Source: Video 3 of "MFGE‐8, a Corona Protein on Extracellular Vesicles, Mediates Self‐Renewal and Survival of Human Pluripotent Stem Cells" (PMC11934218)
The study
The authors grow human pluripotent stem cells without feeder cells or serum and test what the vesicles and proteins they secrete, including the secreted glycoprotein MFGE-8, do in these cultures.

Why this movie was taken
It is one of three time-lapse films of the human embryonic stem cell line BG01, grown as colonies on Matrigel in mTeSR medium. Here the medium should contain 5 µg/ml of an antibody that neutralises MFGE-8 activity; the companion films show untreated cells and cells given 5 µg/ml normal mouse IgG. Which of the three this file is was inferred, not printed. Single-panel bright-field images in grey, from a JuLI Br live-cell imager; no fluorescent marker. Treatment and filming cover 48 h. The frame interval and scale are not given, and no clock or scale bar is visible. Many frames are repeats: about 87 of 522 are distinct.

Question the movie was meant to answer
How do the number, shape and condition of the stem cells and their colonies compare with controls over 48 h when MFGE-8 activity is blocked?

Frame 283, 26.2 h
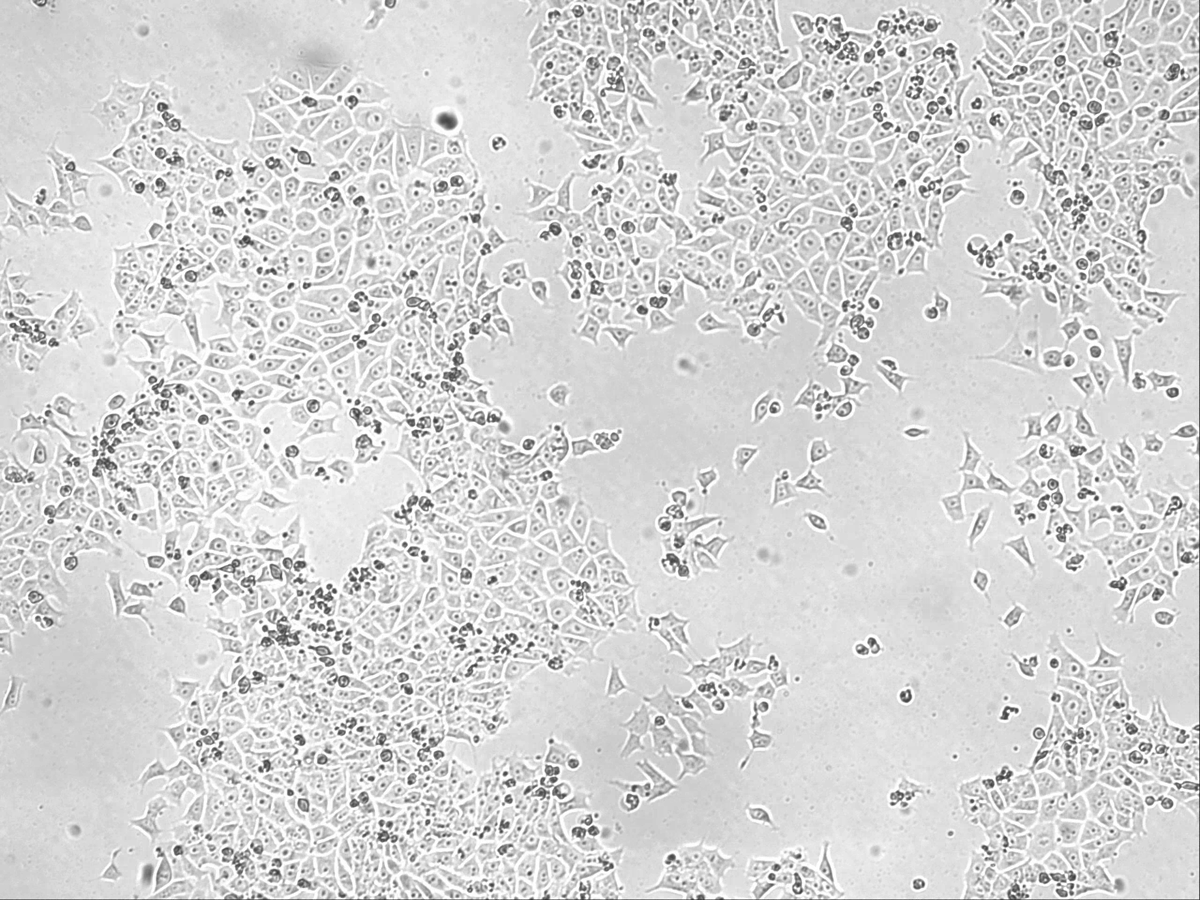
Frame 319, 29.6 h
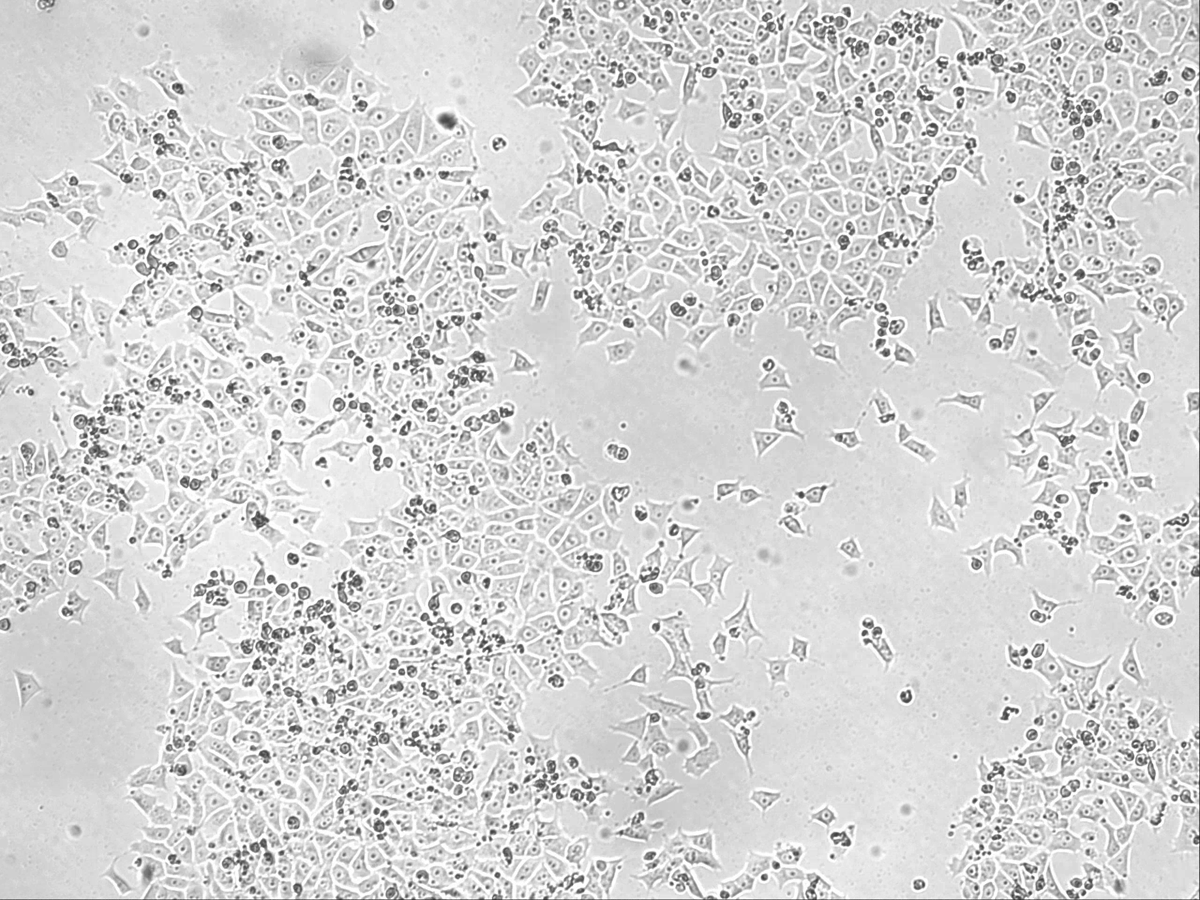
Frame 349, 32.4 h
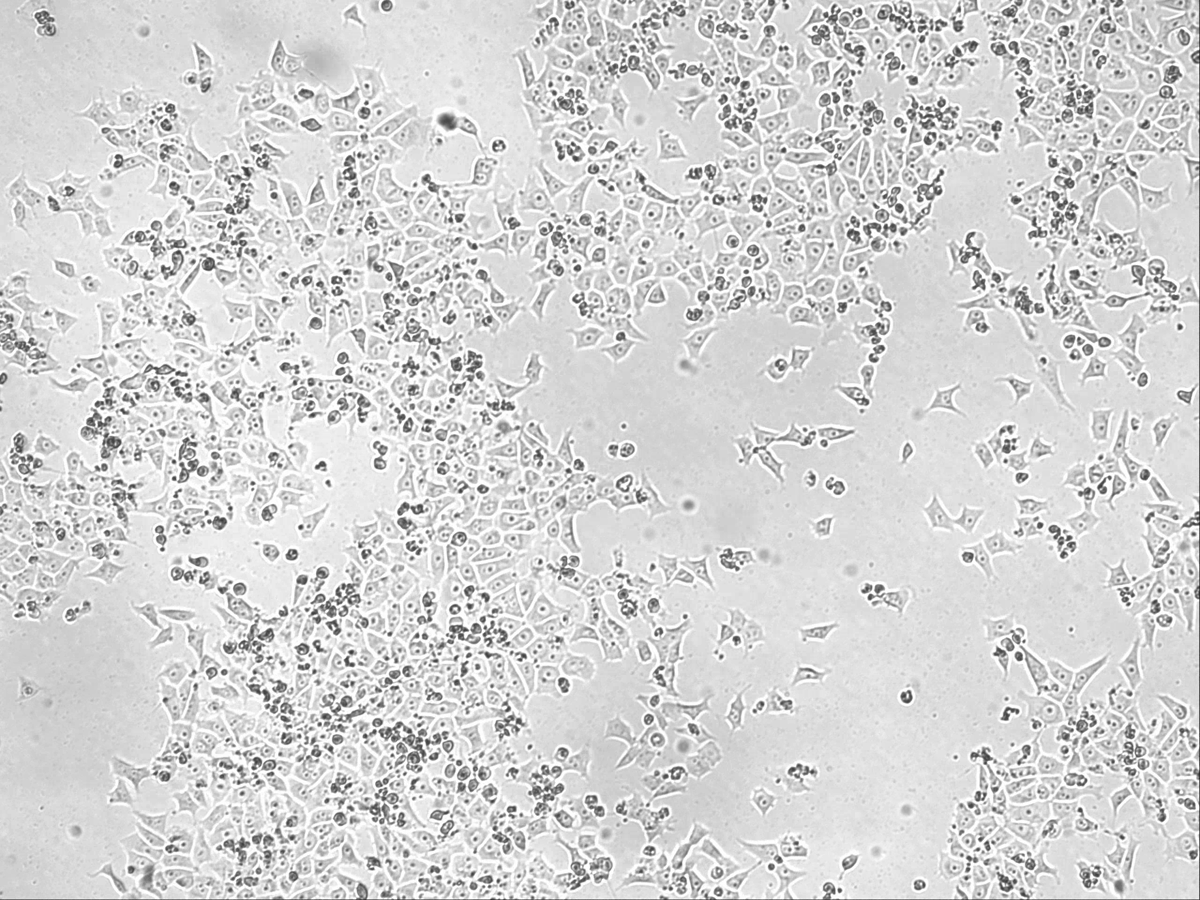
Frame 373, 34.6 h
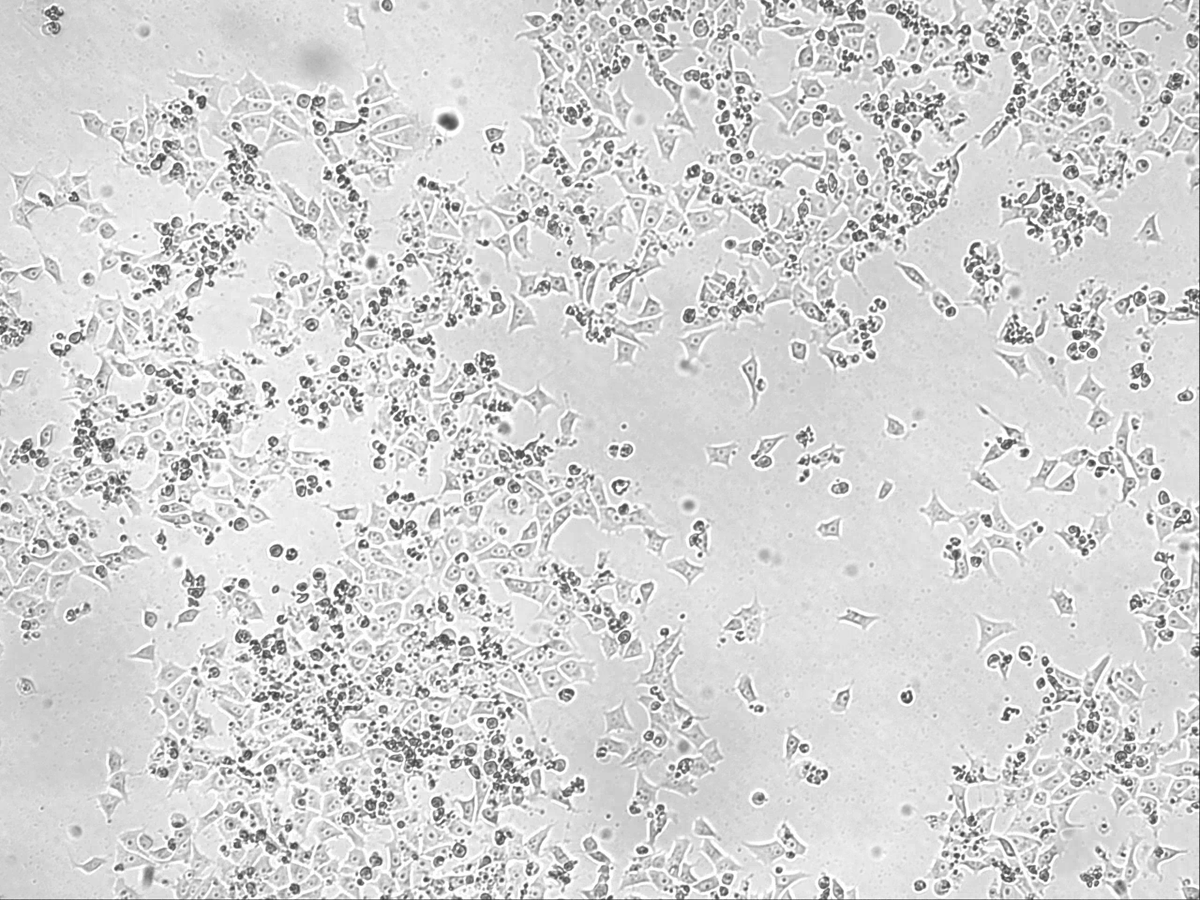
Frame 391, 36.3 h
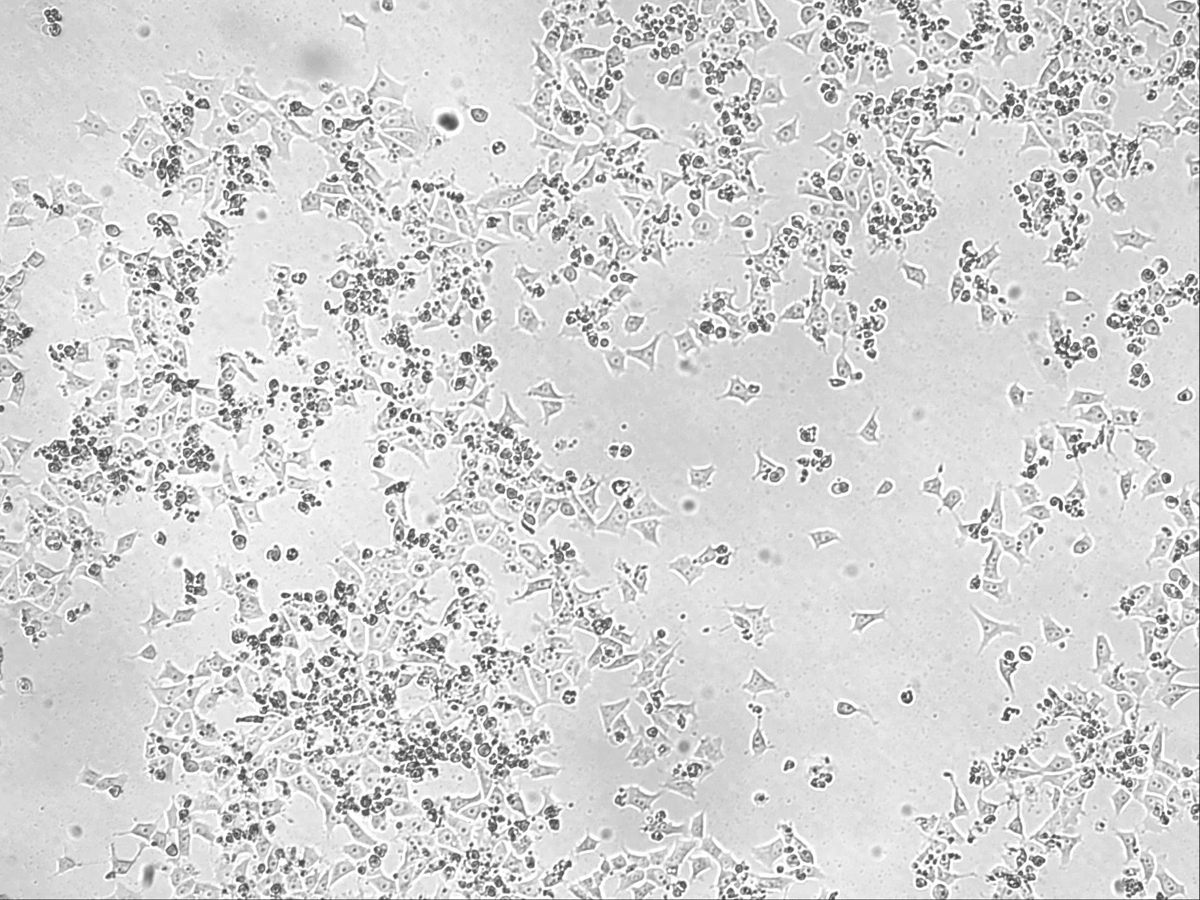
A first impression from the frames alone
Scattered cells seem to outlast the dense sheets, the reverse of what isolation-driven death predicts. Seen: the loose remnant right of the lower colony disperses into single, small, spread cells by about 24-26 h. Spread cells are still in that area at 48 h with few dark rounded bodies among them. Rounded cells and fragments build up most heavily in the formerly continuous sheets, especially the lower colony. Known: isolated human pluripotent stem cells usually die through ROCK-driven contraction. Inference: loss of neighbours may not be the main cause of death here. A crowding-linked cause fits better, such as local dead-cell load, a secreted factor, or high tension in large sheets. Alternatively, scattered cells may have become a more motile, isolation-tolerant and perhaps differentiating state. Two confounds are that dead isolated cells may float away, and that dense regions had more cells to lose.

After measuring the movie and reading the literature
Scattered stem cells die too, after dispersing
In one film of dying human stem-cell cultures (probably with MFGE-8 blocked), thinly populated spots keep more living cells than crowded ones, but 8 of 9 scattered cells that could be followed from 34 h also died, so lasting longer than crowded cells is not shown.

The key comparison, death per cell in sheets against death per scattered cell, could not be made. Sheet patches followed at every frame pull back and pile up at about 34-36 h, and death, retraction and departure cannot be told apart. What follows is limited by that, and by being one film.

The first reader noticed that as the colonies fail, a loose group to the right of the lower colony still holds spread cells at 48 h while the thick sheets become mounds of dark debris. As a map this is right. Between 26 and 48 h the loose group kept 84% of its living area and the open ground 77%; the lower, left and top sheets kept 56, 38 and 54%. The denser a place at 26 h, the less living area it kept (rho -0.51, 82 tiles).

Scattered cells are not spared, however. In the open ground, 8 of the 9 spread cells that I could follow from 34 h rounded up or broke apart, and 1 survived. About 7 more were lost from view, and the cells were chosen after viewing, so this shows that they die, not how fast. Most bodies stayed where they fell. The loose group also stops being clean after about 40 h (dead fraction 0.05-0.10, then 0.22-0.27). The open area ends with the same dead fraction as the top sheet, 0.46.

Movement supplies part of the apparent advantage. Places nearly empty at 26 h gained over five times their living area, and cells entered the loose group from neighbouring edges. I did not count that traffic.

Whether crowding adds to death is unsettled. New dead area per living area showed no link with starting density up to a 35 h start. Yet by current density, the most crowded class gained dead area two to four times faster than the next class in three of four intervals, and reversed in the last. Overlapping bodies also hide deaths in mounds. Isolation is unlikely to be the main trigger: dark bodies build up inside joined sheets, one solitary cell was followed alive for 22 h, and another for about 19 h before dying.

Neither companion film collapses, and both contain spread single cells. The paper reports death, shape change and an EMT gene signature, and shows its integrin at colony edges, but I found no split of death by density. Its Figure S3a image was not available. Solitary stem cells mostly surviving 20 h is already published for normal cultures.

Verdict: a real regional pattern whose meaning this film cannot settle. Dispersal plus widespread death is the likeliest reading; a crowding effect or a modest advantage in the loose group remains open.

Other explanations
1. Crowding-linked death (dead-cell load, secreted factor, tension), about 20%. For: rho -0.51 for live retention, +0.39 for final dead fraction; dense class 2-4 times the next class in three of four intervals. Against: tile dead gain per live area is not higher in dense tiles; sparse classes also gain dead area; scattered cells die (8 of 9 followed). Area saturation in mounds could hide a real effect.
2. Scattered cells are a motile, isolation-tolerant, perhaps EMT-like state, about 10%. For: solitary A followed alive 22 h, B about 19 h before dying; EMT gene set. Against: single spread cells also occur in both companion films; no marker.
3. Isolation-type death as the main cause, about 5%. For: paper's rhMFGE-8 rescue of dissociated cells (Fig 4f). Against: dark bodies build up inside still-joined sheets; A and B lasted about 20 h.
4. Artefact of classifier, drift or debris, about 5%. Static bodies stay in register; the same test run backwards gives rho +0.20, not negative, so it is not regression to the mean. Classifier error about 15%.

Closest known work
Nearest: PMC5428844 (opened, passages). H9 single hESCs on Matrigel/mTeSR1, no neighbour within 150 µm, ROCK inhibitor for the first 5 h; 26 cells, 4% dead at 20 h. Same: solitary hESCs can live about 20 h. Differs: no blockade, fresh seeding rather than escape from colonies.
PMC4585647 (opened, passages): hPSC survival rises with neighbours and density after seeding, the opposite trend to the first reader's claim.
PMC5071844 (opened, passages): AKT inhibition in hPSCs grown to confluence gives ballooning, detachment and apoptosis, so sheet cells can die without dissociation; no spatial analysis in passages read.
PMC11934218 (source, opened): death and EMT signature, no density split found.
PMC6262870 (abstract only): integrin beta1 block lowers hESC adhesion and survival.
Left as new: only the place-based map of live and dead area, and a few scattered-cell fates, in a culture presumed to be MFGE-8-blocked, in one film.

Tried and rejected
- Threshold segmentation: isolated spindle cells were called dead.
- First classifier: false dead calls in the top-right sheet; rebuilt with time-averaged background.
- Sheet-cell tracking at full rate: failed at collapse, so no sheet death rate.
- Dead gain by current density: not monotonic; goes partly against my reading and is reported.
- Backward-in-time tile test: rules out regression to the mean.
- Density test in companion films: not run, their sheets do not collapse.
- My earlier wording that new death is independent of crowding was withdrawn, because two measures disagree and area saturates in mounds.

